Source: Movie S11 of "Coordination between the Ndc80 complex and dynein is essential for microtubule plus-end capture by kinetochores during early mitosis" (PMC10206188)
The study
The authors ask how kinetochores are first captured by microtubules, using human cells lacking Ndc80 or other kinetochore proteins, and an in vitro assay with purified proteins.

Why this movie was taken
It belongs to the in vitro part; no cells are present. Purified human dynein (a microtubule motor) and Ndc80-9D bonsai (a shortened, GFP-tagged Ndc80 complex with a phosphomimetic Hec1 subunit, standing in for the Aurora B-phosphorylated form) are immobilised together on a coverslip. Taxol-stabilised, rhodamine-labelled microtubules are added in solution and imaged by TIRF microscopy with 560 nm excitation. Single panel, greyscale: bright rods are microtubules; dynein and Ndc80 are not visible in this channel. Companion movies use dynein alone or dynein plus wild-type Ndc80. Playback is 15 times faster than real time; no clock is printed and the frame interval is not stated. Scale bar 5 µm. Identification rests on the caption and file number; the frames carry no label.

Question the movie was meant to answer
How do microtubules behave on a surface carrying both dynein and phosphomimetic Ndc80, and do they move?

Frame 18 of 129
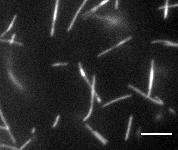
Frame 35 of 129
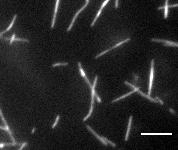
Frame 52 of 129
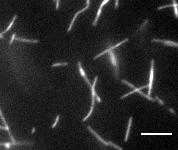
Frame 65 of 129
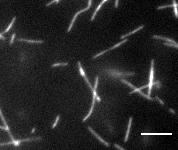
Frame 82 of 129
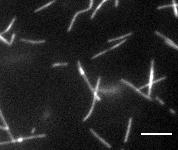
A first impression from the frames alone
New microtubules tend to be captured in contact with, or beside, already bound microtubules. Seen: one newcomer sharpens across a bound short rod. A second pivots down next to the S-shaped filament. A third first becomes sharp with its lower end at the upper end of the diagonal rod. A fourth hangs from the short rod left of the central group before lying down. A long loose filament over the bare area at lower left (frames 108-129) is clearer at frame 118 but blurs again and never binds. Bound filaments cover only a small part of the glass, so this clustering may not be chance. Inference: a bound microtubule may help recruit the next one, through dynein bridging two lattices, protein released from the glass or carried on the lattice, or depletion forces. Such lattice-assisted capture would be a second capture route in an assay designed for capture by surface proteins. With about four events, chance is a serious alternative.

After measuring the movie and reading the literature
Microtubules landing near others fits chance
In this one movie, four of four new microtubules that stayed settled within a micrometre of one already on the glass, but rods dropped at random would do so about two times in three each, so no attraction is shown.

The tests that would settle this claim could not be run: landing maps in many sparse fields, single-protein surfaces at matched density, and images of the proteins. One movie with four lasting arrivals is all there is.

The question is whether microtubules arriving from solution prefer places where another is already stuck. If so, an assay built to test capture by surface dynein and Ndc80 would contain a second route.

The movie has 31 real images, 2 s apart by the Fig. 6 legend. All four described events are visible, and 4 of 4 come within 1 um of a bound rod. One crosses a short rod at left. One swings down at the top edge. One becomes sharp end to end with the diagonal rod, then glides beside it without zipping on. One stays by a short rod for about 8 s, touches it, then lies 1 um away. The first two reach the image border, so their first contact may lie outside the field. The reader missed an end-on-like contact on bare glass in frames 95-102, 4.7 um from any rod, which let go after about 4 s.

The argument for clustering was that bound filaments cover little glass, about 8% of pixels. But an arriving microtubule is a 3-5 um line. Rods of matching length dropped at random came within 1 um of a bound rod in 60-72% of trials and within 0.4 um in 39-52%. Four of four within 1 um is expected by chance about one time in five.

The result depends on scoring. If the closest frame is used for the top-edge event and the short-rod event, 4 of 4 lie within 0.4 um, with chance probability 0.039 and summed-distance p=0.032. Other frames give p=0.06-0.28, and the combined test gives p=0.41-0.66 throughout. Events and frames were chosen after looking, so I do not treat 0.03 as evidence of attraction, but it counts against a firm negative. Power is also low: 0.30 if half of newcomers were recruited.

In S12 and S13, same surface, 0 of 3 landings touched a visible rod (1.1-2.0 um away). Those clips were chosen for display, so they show only that contact is not needed. S10 and S9 could not test it.

The source paper scores landing mode, not neighbours. Dynein bridging microtubules is known (PMC3762337). The contacts are real; a tendency beyond chance is not shown, and its cause is untested.

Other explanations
1. Lattice-assisted capture by dynein or Ndc80 bridging two microtubules (about 10%). For: brain dynein cross-links and bundles microtubules; Ndc80-9D and dynein can sit on lattices (Figs S5B, S6D); E4 stays by the short rod for about 8 s; the most favourable scoring gives p=0.03-0.04. Against: E3 and E4 do not zip onto their partners; 0 of 3 S12/S13 landings touch a rod. Untested: neither protein is imaged here.
2. Steric trapping or lingering of loose filaments among bound ones (about 9%). For: the central haze stays among bound rods from about frame 44 to 125 without lying flat. Mechanism untested.
3. Patchy protein on the glass, shared by old and new microtubules (about 5%). Untested without protein images.
4. Depletion by a crowding agent (about 1%). Against: none is listed in the image buffer.

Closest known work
PMC3762337 (opened): brain dynein cross-links microtubules into bundles and slides antiparallel ones. Same: dynein joining two microtubules, a possible route for lattice-assisted capture. Different: dynein added in solution, biotin-anchored bundles, no Ndc80, no landing positions. Left as new: only whether landing sites are biased towards bound microtubules on a dynein plus Ndc80 surface, which is not shown here. PMC10206188 (source, opened): same movie, landing modes only. PMC6459870 (abstract only): bead-bound CENP-E and Ndc80 in end conversion. PMC6510761 (abstract only): kinesin spacing under gliding microtubules. Checks found no paper mapping landings against bound filaments; the search is limited to titles and abstracts.

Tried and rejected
Automated detection of newly sharp objects also picked up moving haze, so events were listed by eye with its help. A stricter haze cut-off (0.2) deleted real rods, including the diagonal one (E3 distance jumped to 8.1 um), and was rejected; cut-offs 0 and 0.12 agree. Scoring E2 and E4 at one frame only was replaced by all six combinations, because the answer depends on it. Template matching of S12 and S13 into S11 peaked at 0.71 and 0.75, so overlap with the main field is not established.

